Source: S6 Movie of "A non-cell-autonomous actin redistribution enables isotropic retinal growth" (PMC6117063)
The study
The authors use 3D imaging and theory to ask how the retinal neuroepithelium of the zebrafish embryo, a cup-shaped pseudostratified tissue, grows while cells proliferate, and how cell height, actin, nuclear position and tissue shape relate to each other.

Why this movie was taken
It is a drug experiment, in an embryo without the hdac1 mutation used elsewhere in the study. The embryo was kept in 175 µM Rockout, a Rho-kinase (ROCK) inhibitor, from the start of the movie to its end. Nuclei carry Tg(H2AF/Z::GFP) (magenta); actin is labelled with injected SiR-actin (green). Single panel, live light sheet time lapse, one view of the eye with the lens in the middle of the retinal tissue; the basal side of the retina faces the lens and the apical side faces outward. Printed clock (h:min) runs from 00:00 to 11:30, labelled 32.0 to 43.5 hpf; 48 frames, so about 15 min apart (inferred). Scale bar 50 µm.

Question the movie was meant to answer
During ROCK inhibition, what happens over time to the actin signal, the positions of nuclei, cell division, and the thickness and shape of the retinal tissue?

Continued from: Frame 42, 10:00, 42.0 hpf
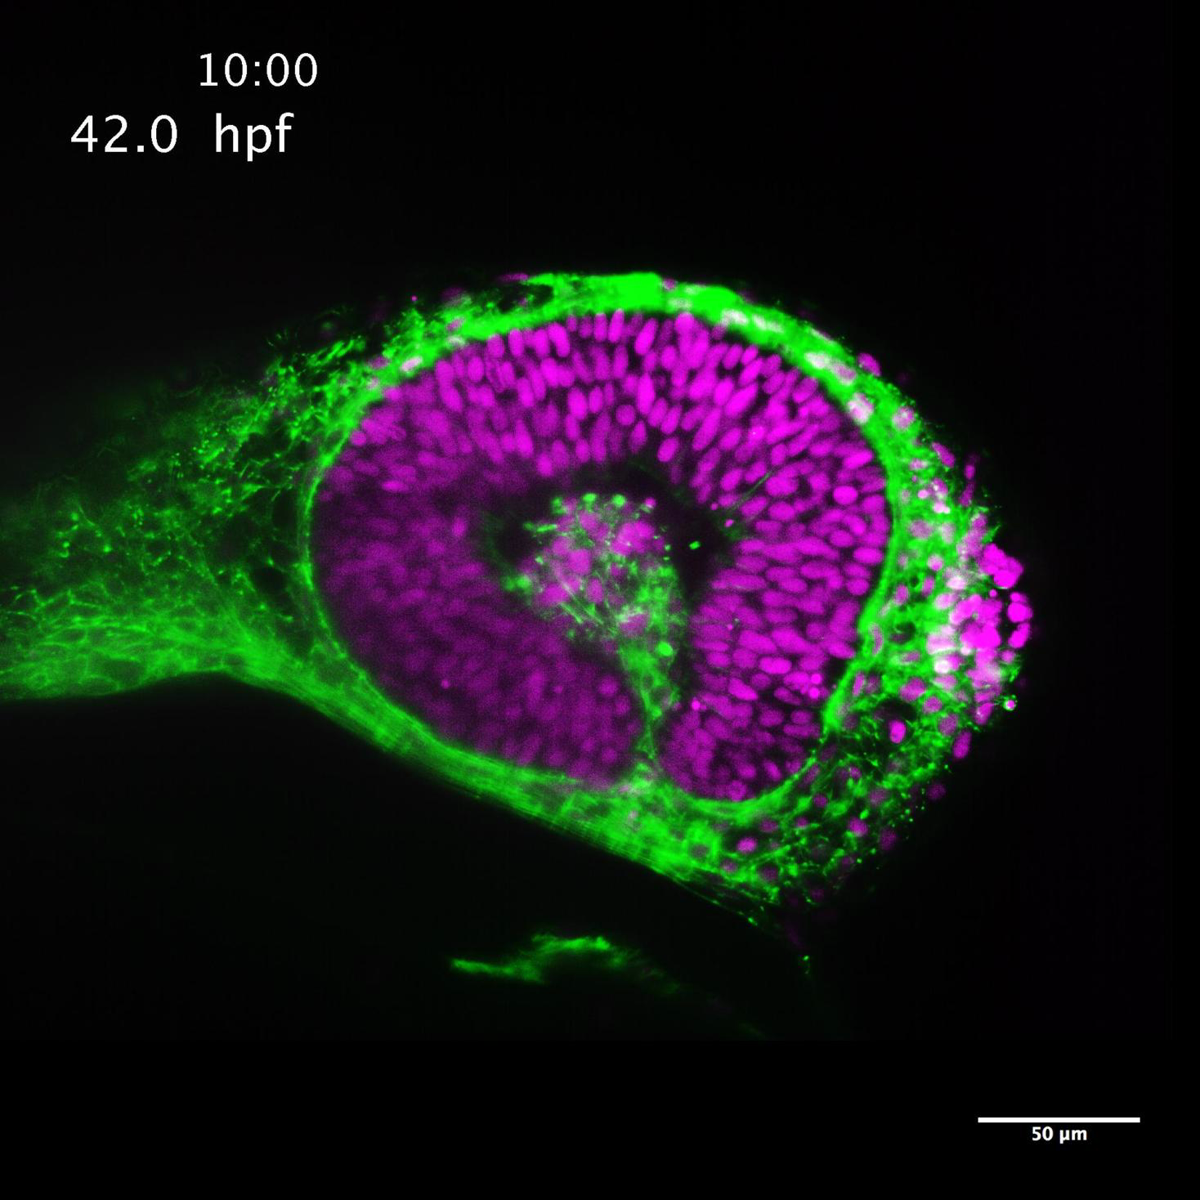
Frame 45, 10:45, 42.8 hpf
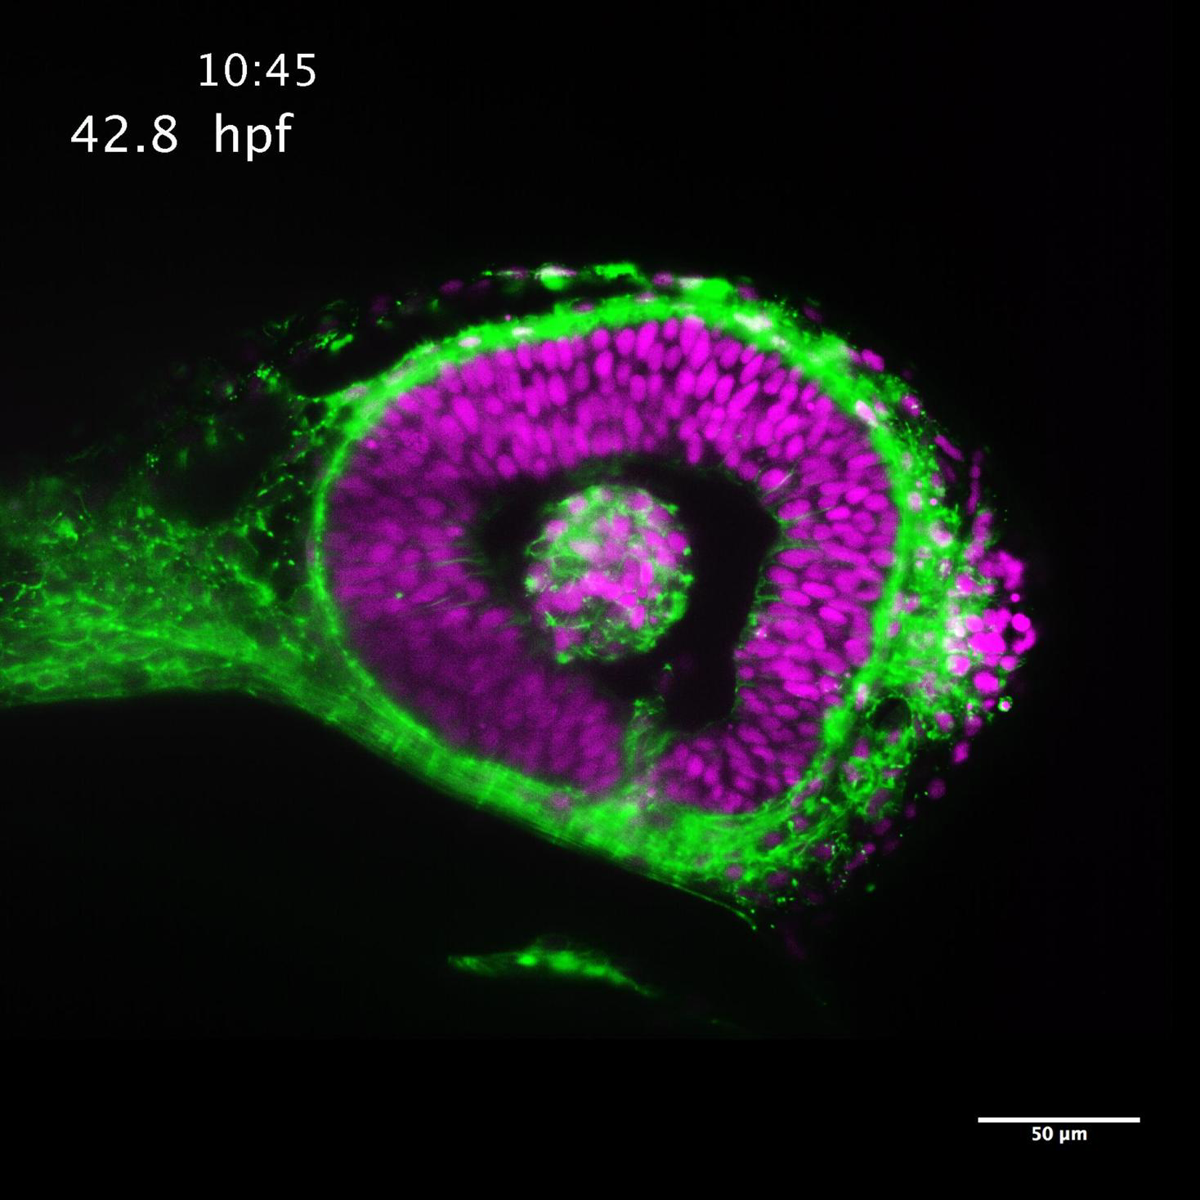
The retinal neuroepithelium still stands as a columnar wall late in ROCK inhibition, and its nuclei still reach almost to the basal edge away from the head. There the nucleus-free margin is only about 4 µm deep and carries little SiR-actin, as before the section changed, so the loss of the basal zone is not peculiar to one cut. Fine stripes do show on the head-facing side, so loss of actin along the cells is not complete. Nuclei away from the head look more slender and apicobasally aligned again, which suggests that at least part of their earlier plumpness was sectional.

By 10:30 the lens is a compact, nucleus-rich ball in a wide cavity, and the actin-rich tissue linking it to the fissure is mostly gone from view. So abrupt a change fits a new section better than lens detachment. The wall away from the head now measures about 39-43 µm, and a different cut could account for this thinner value. Fissure margins remain unfused, and no division is certain.

Outside, spaces reopen beneath the surface layer, and the bulging cluster resolves into separate round nuclei of uneven size, supporting rounding or death of surface cells.

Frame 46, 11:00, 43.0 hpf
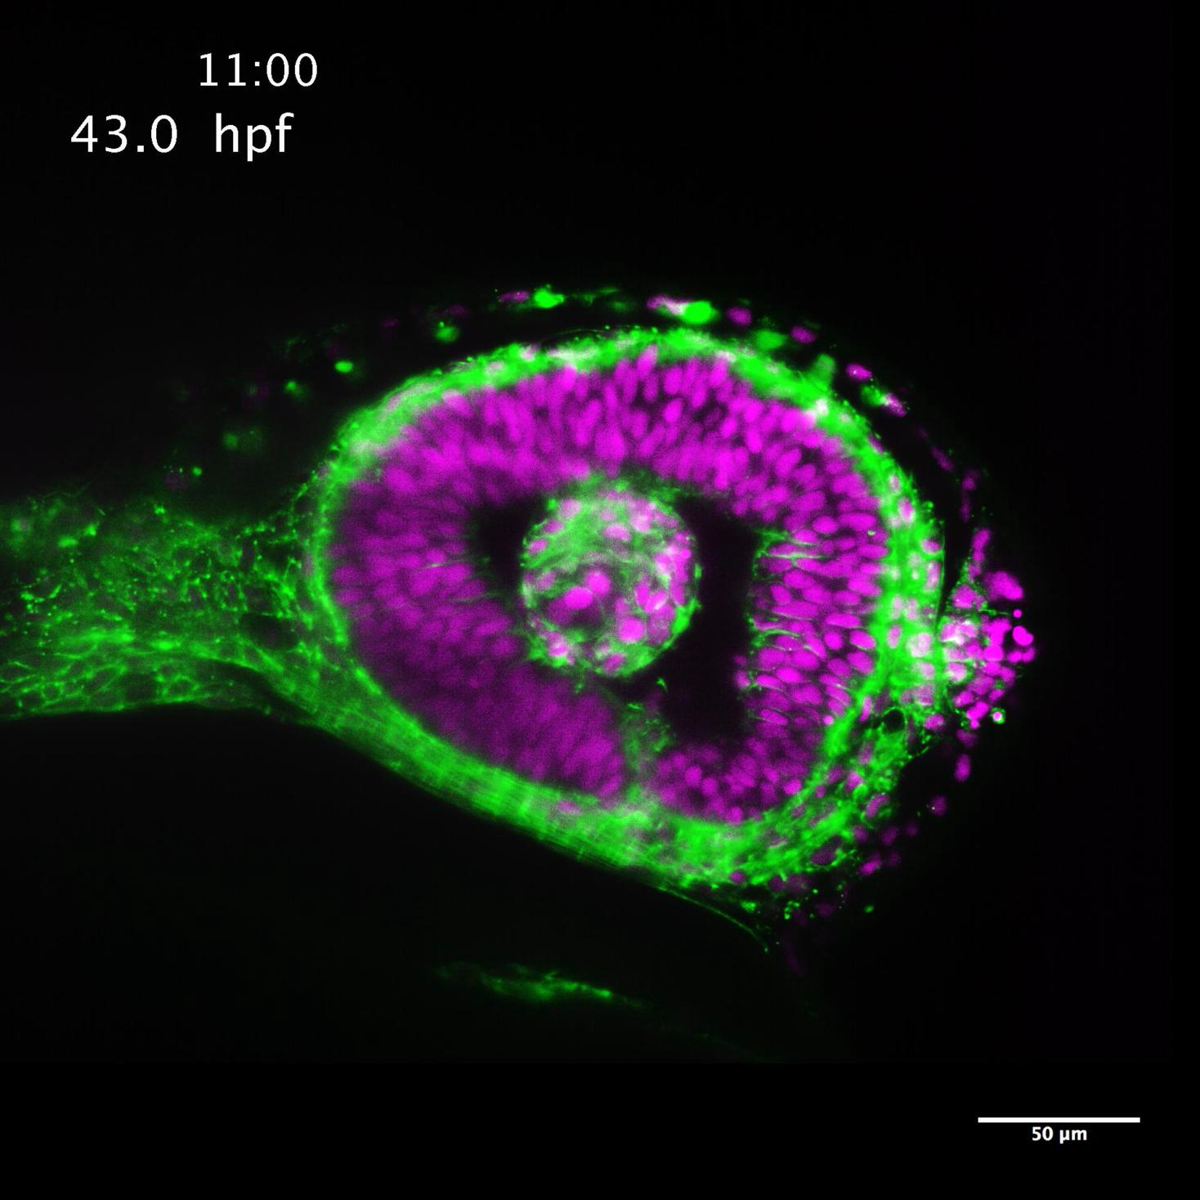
The retinal progenitors away from the head keep their columnar form eleven hours into ROCK inhibition and still carry lateral actin. Fine SiR-actin lines now run from their basal edge between slender, apicobasally aligned H2AF/Z-labelled nuclei, probably marking lateral cortices. They lie between nuclei and do not form a basal band free of nuclei, so actin persists along some cells although the basal zone has not returned. This wall measures about 38 µm. Cell shortening is possible, but the retinal profile is about a tenth smaller in area than at 10:45 and the lens shows a new section, so true thinning cannot be claimed.

The lens now meets the opposite retinal wall, supporting the view that its apparent isolation was sectional.

Outside, a wider gap separates the retina's actin-rich rim from a discontinuous surface layer of scattered nuclei and rounded, actin-bright cells. Weakened adhesion or cell loss, fluid accumulation, or a different cut could explain this. The clustered round nuclei persist, the fissure margins remain unfused, and no division is certain.

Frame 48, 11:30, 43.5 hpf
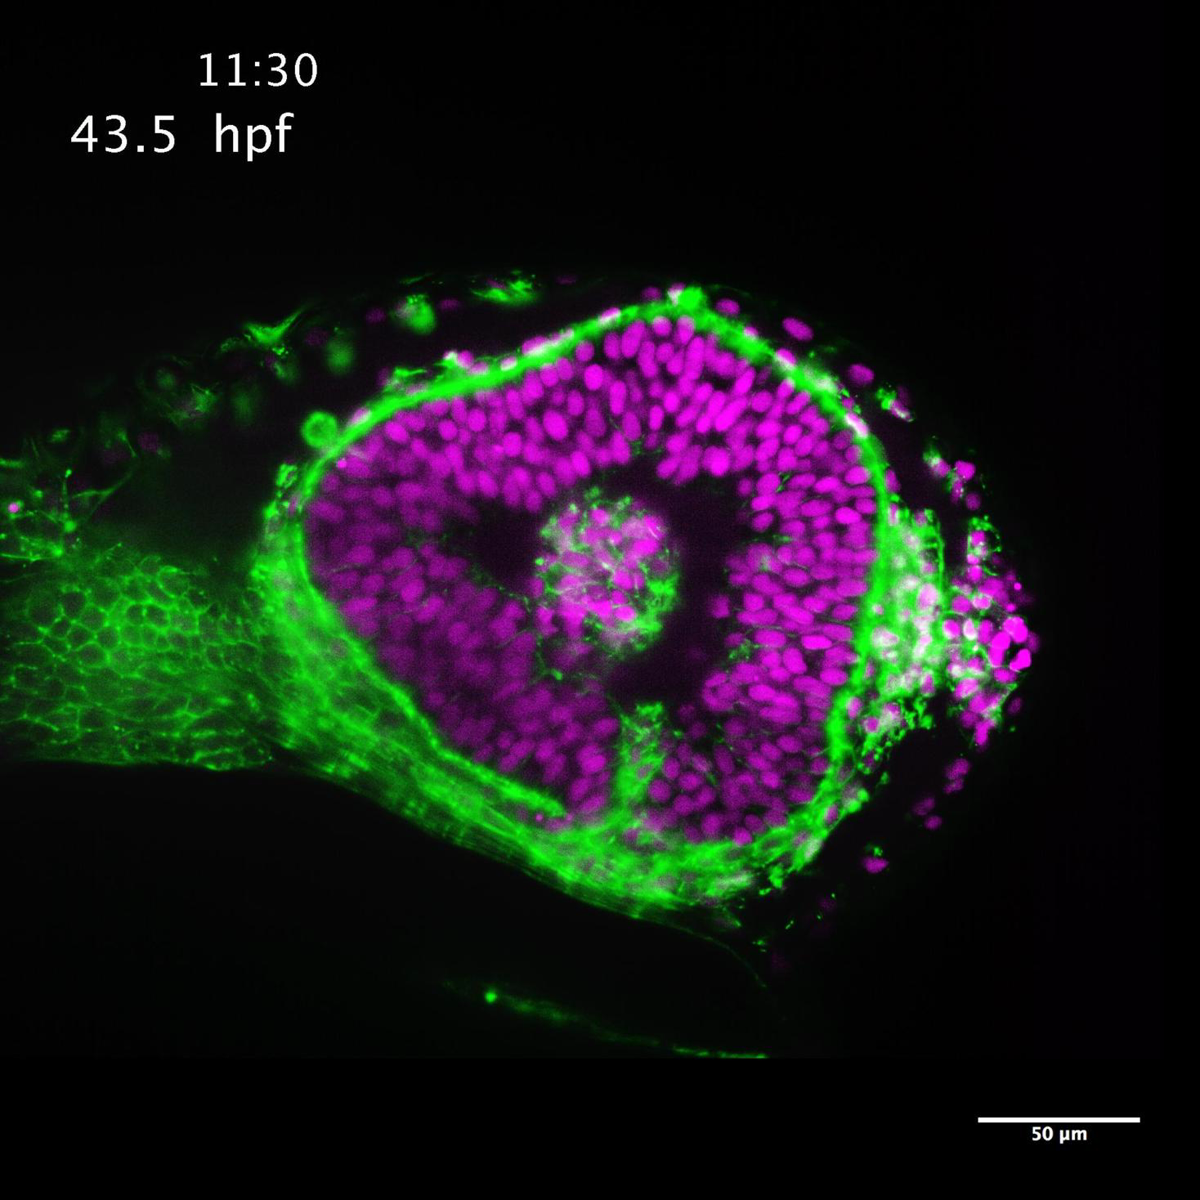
The retinal neuroepithelium remains a columnar wall after eleven and a half hours of ROCK inhibition, but its outline turns angular. The rim opposite the fissure, only slightly flattened at 11:00, straightens further by 11:15 and now meets at a blunt peak. Unbalanced tissue tension could deform it this way, although an abrupt new section contributes: the lens profile shrinks and head epithelium appears as a polygonal cell sheet.

Progenitor nuclei now look shorter, plumper and more separated. The stronger radial SiR-actin lines of 11:00 are gone, but short, thin actin outlines still run between cells around much of the cup, so lateral actin is redistributed or cut differently and not absent. More telling, nuclei away from the head have reached almost to the basal edge in every section since about 06:30, including several cut differently, and the basal actin band has not returned. This makes lasting nuclear spread into the once nucleus-free zone the best-supported change in the retina.

The wall measures about 40-50 µm, so no net thickening from baseline is evident. Actin-rich tissue still separates the fissure margins, and no division is certain.

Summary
The retinal neuroepithelium is a cup of elongated progenitors, with nuclei stacked between the outer apical surface and the basal surface facing the lens. At 00:00 a basal zone about 10 µm deep holds radial SiR-actin stripes but no nuclei. Under ROCK inhibition the wall stays columnar, so the progenitors do not collapse. Before 02:30, changes are mostly reversible and follow shifts in section. From 02:30 the basal stripes fade gradually, to about a third of their strength by 07:00 and a quarter by 10:00, while periocular actin stays bright. Over the same hours nuclei spread basally: away from the head the nuclear layer thickens from about 36 to 46-50 µm, and from about 06:30 nuclei nearly reach the basal edge. Reduced contractility probably weakens the basal actin that kept nuclei out; in zebrafish retina, blocking myosin also prevents basal actin accumulations from persisting (PMC2791877). The profile barely grows, and by 11:15-11:30 its outline turns angular. Periocular cells change from a compact band to a loose, spiky, then granular mesh and finally scattered cells.

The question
Largely. SiR-actin falls in the basal zone (compare 02:30 with 07:00 and 10:00), though lateral lines at 11:00 argue against complete loss. Nuclei fill the basal zone progressively between 02:30 and 06:30. Wall thickness stays near 40-55 µm, and profile area stays near 20,000 µm² from 04:00 to 10:45. In an untreated embryo of the same study, with a different actin reporter, the wall away from the head thickens from about 58 to 75 µm between 34.0 and 43.5 hpf and basal actin is still bright near 42.5 hpf. The treated retina therefore probably loses basal actin early and grows poorly. Progenitors still divide early: condensed bars at 00:45, an anaphase-like pair at 02:45 and a chromatin ring that becomes two masses at 04:00-04:30. No clear figure was found later, but sections 15 minutes apart could miss many. One treated embryo, no vehicle control and changing sections limit the conclusion.

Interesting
First, basal actin fades over the same hours as nuclei advance toward the basal surface. The actin band may act as a barrier to nuclei, or incoming nuclei may displace it. Confidence is moderate for the coupling and low for its direction. Full-volume imaging with drug washout, and mosaic loss of contractility in single cells, would separate these.

Second, small, bright chromatin spheres accumulate beside the optic fissure around 07:00-08:30, then fewer are visible by 10:00. One sphere lasting from 04:15 to about 06:15 argues against mitosis. Confidence is moderate for death and low for clearance. Caspase-3 and phospho-histone H3 staining, with a vehicle control, would separate death, arrested division and phototoxicity.

Third, the fissure margins seem to draw together while actin-rich tissue still separates them at 11:30. This need not be a drug effect: closure spreads along the fissure from about 30 to 56 hpf (PMC5826230), and the untreated embryo's fissure is also still open near 43 hpf. Confidence in a fusion defect is low. Laminin staining of treated and control embryos to later stages would test it.

